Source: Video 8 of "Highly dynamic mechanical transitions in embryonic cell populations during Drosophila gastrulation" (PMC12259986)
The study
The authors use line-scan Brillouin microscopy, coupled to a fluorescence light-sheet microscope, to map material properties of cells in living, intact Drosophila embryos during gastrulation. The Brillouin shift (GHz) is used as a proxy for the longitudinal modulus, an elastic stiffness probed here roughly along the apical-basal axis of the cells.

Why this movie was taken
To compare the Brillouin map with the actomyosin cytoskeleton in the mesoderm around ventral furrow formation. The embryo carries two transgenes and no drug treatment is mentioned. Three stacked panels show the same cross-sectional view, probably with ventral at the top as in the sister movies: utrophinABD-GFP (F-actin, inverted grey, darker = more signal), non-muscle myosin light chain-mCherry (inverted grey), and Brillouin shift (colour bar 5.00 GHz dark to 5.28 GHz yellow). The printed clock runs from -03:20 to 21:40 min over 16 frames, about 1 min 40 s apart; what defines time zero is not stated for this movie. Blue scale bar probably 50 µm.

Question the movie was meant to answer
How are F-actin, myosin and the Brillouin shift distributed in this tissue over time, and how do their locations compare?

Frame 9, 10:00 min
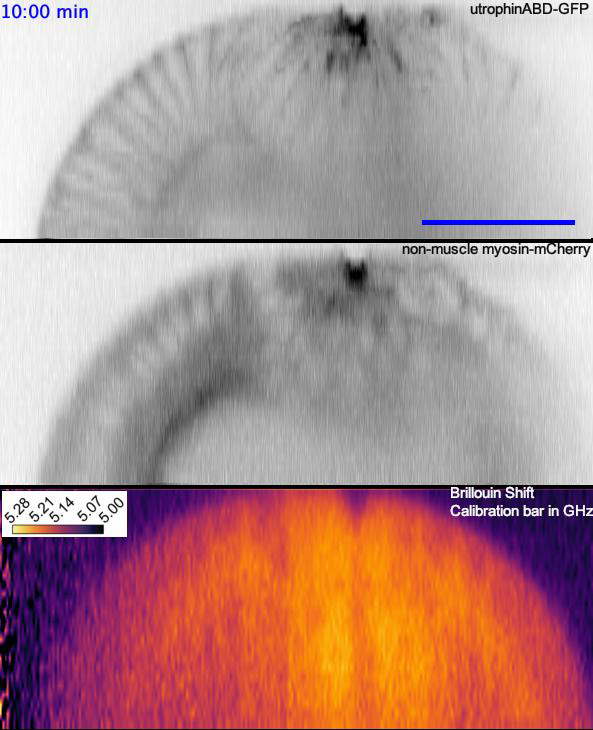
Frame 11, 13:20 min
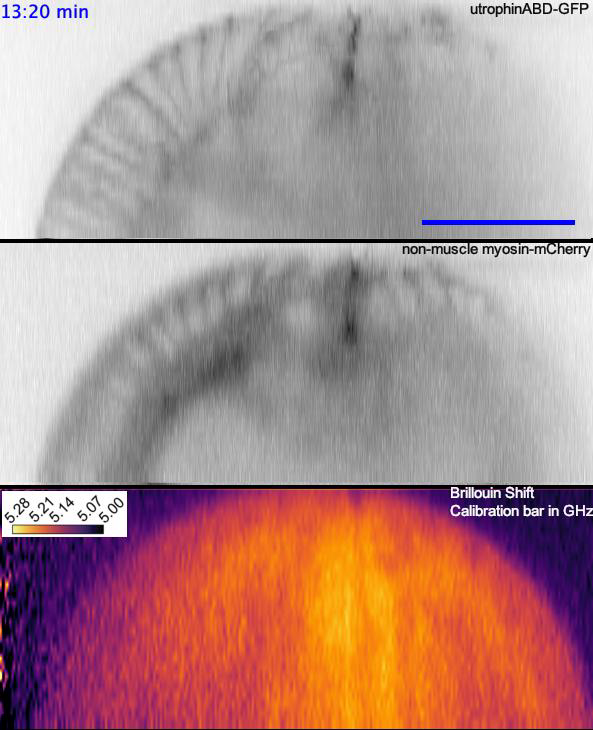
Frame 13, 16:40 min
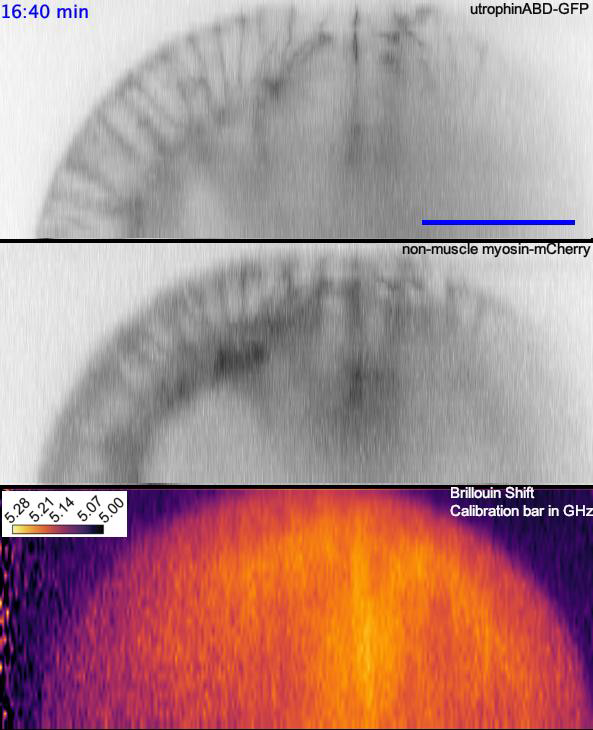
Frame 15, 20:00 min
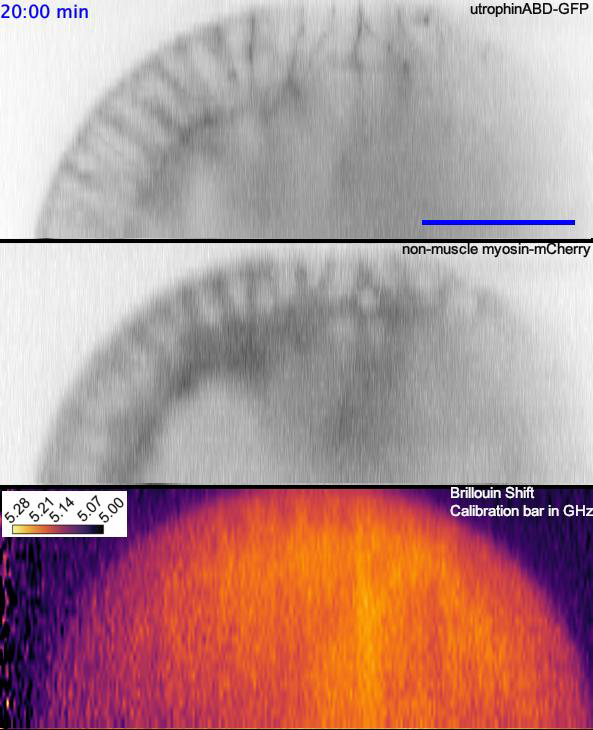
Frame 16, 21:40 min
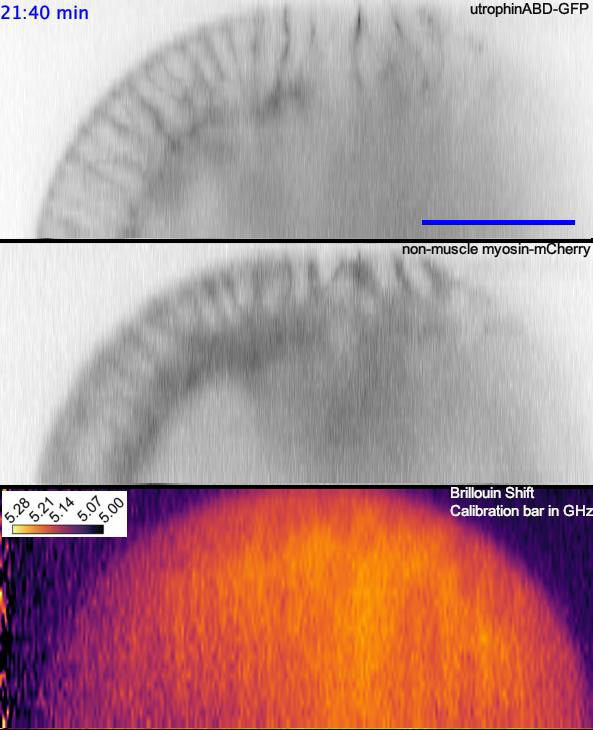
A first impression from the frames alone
Basal myosin forms a dense block at the ectoderm edge at 16:40 and fades within one interval. The flank's basal band is not uniform: its margin nearest the mesoderm becomes a dense, blunt block at 16:40, with a thinner, shallower extension toward the seam, and most of the density is gone by 18:20. The timing coincides with closure. A brief basal contraction could shorten the edge cells or brace them against the yolk; alternatively cytoplasm is compacted there, or a stronger cell passes through the plane. The step between block and extension may mark two cell populations.

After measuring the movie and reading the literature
Basal myosin edge fades; no proven brief pulse
In one embryo, the dark myosin patch under the ectoderm edge at 16:40 is the end of a basal band that is already dense in earlier frames and fading overall; it does drop by about a fifth in the next frame, but a brightness shift across the whole picture makes the loss look larger.

When the fly mesoderm folds inward, the flanking ectoderm slides toward the midline. Its yolk-facing ends still carry myosin left from cell formation. The first reader saw a dense myosin block at the edge of this basal band at 16:40, mostly gone by 18:20, and proposed a short contraction.

What cannot be tested comes first. This is one embryo with one readable flank. None of the three other movies opened shows myosin, and there is no basal-area measure, fate marker or perturbation. The right side is too dim to count as a negative. Cause is therefore untested.

The block is real: in frame 13 it stands out beside the mesoderm and is neither a column stripe nor a compression tile. It does not appear then. Followed along the curved band, the maximum is 1.68, 1.60, 1.68, 1.63 and 1.63 in frames 9-13, in units of the yolk signal, then 1.28. Local contrast is as strong in frame 11. The band is strongest in frame 1. Two measures favour the first reader: a fixed region rises by 8-23% from frame 12 to 13, and the left edge is sharpest in frame 13. Because the dense spot lies elsewhere in frame 12, movement and growth cannot be separated there.

The fall is partly real. It is 17-22% in all 27 region choices and steeper than about 98% of window-intervals late in the movie. It is not most of the density. It also coincides with a drop of about eight grey levels everywhere, seen in both fluorescence channels. Tissue entering a two-slice section could contribute, since image patterns match less well from frame 12 on. Crowding could too, as membrane and lipid-droplet markers are dense in the same corner. F-actin peaks beside the block, not on it.

The source paper shows the margin patch in Fig. 3a up to 13:20 without comment. The text and supplements searched do not discuss it. The nearest published result is PMC6276876: basal myosin falls about five-fold in mesoderm and only about three-fold in ectoderm.

The best reading is the margin of a known, fading basal band, made to look like a pulse by one sharp frame and a brightness step. A contraction is not supported. A faster local loss at the edge remains possible, from one interval in one embryo.

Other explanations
1. Different cells entering the plane. For: only two YZ slices are averaged; myosin pattern match falls from 0.79-0.84 (from frames 9-11) to 0.66-0.74 (from 12-15). Against: deformation could do the same, and one registration shift (9 to 10) disagrees with GFP. Possible contributor, about 0.4.

2. Basal material or cytoplasm crowded at the margin. For: membrane (Videos 1, 3) and Lsd2-YFP (Video 4; Supplementary Fig. 1d) are dense in the same corner. Against: in frame 13 the utrophin peak is beside the block, x about 275. Possible contributor, about 0.3.

3. A real, faster local loss of basal myosin at the edge. For: local 17-22% fall. Against: one interval, coincident with an acquisition or display step. About 0.15.

4. A brief active contraction. For: myosin identity; fixed-region rise of 8-23% before the fall. Against: followed along the band there is no rise at 13; no matching F-actin at the block. About 0.05.

5. Display or codec alone. Against: local contrast and fall survive offset correction. About 0.05.

6. Two populations at the step: no marker, untestable.

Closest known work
Nearest: PMC6276876 (opened, passages read). Sqh::mCherry cross-sections show basal myosin as the cellularisation-front remnant, falling about 5-fold in mesoderm and only about 3-fold in ectoderm (N = 3 embryos). Same: retained but falling ectodermal band beside depleted mesoderm. Left over as new: only a local one-interval drop at the ectoderm edge, in 1 embryo.

PMC8896829 (opened, passages read): lateral ectoderm shortens independently of mesoderm invagination; its basal surface is tracked by basal myosin that can become too dim to segment. No edge block in the passages read.

PMC9081377 (opened, passages read): role of lateral ectoderm in invagination; no edge block in the passages read.

PMC5693868 (abstract only): ectodermal medial-apical contractility, a different surface.

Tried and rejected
Horizontal compression blocks, whole-column stripe; repeated frames; saturation, peak 191 of 255 after smoothing; bleaching alone, since median embryo signal above background is about 82 in frame 1 and 86 in frame 16 while the band falls. My first claim that the late fall was just part of a steady decline was dropped: the local fall is unusually steep. No Brillouin feature stands out at the block by eye.

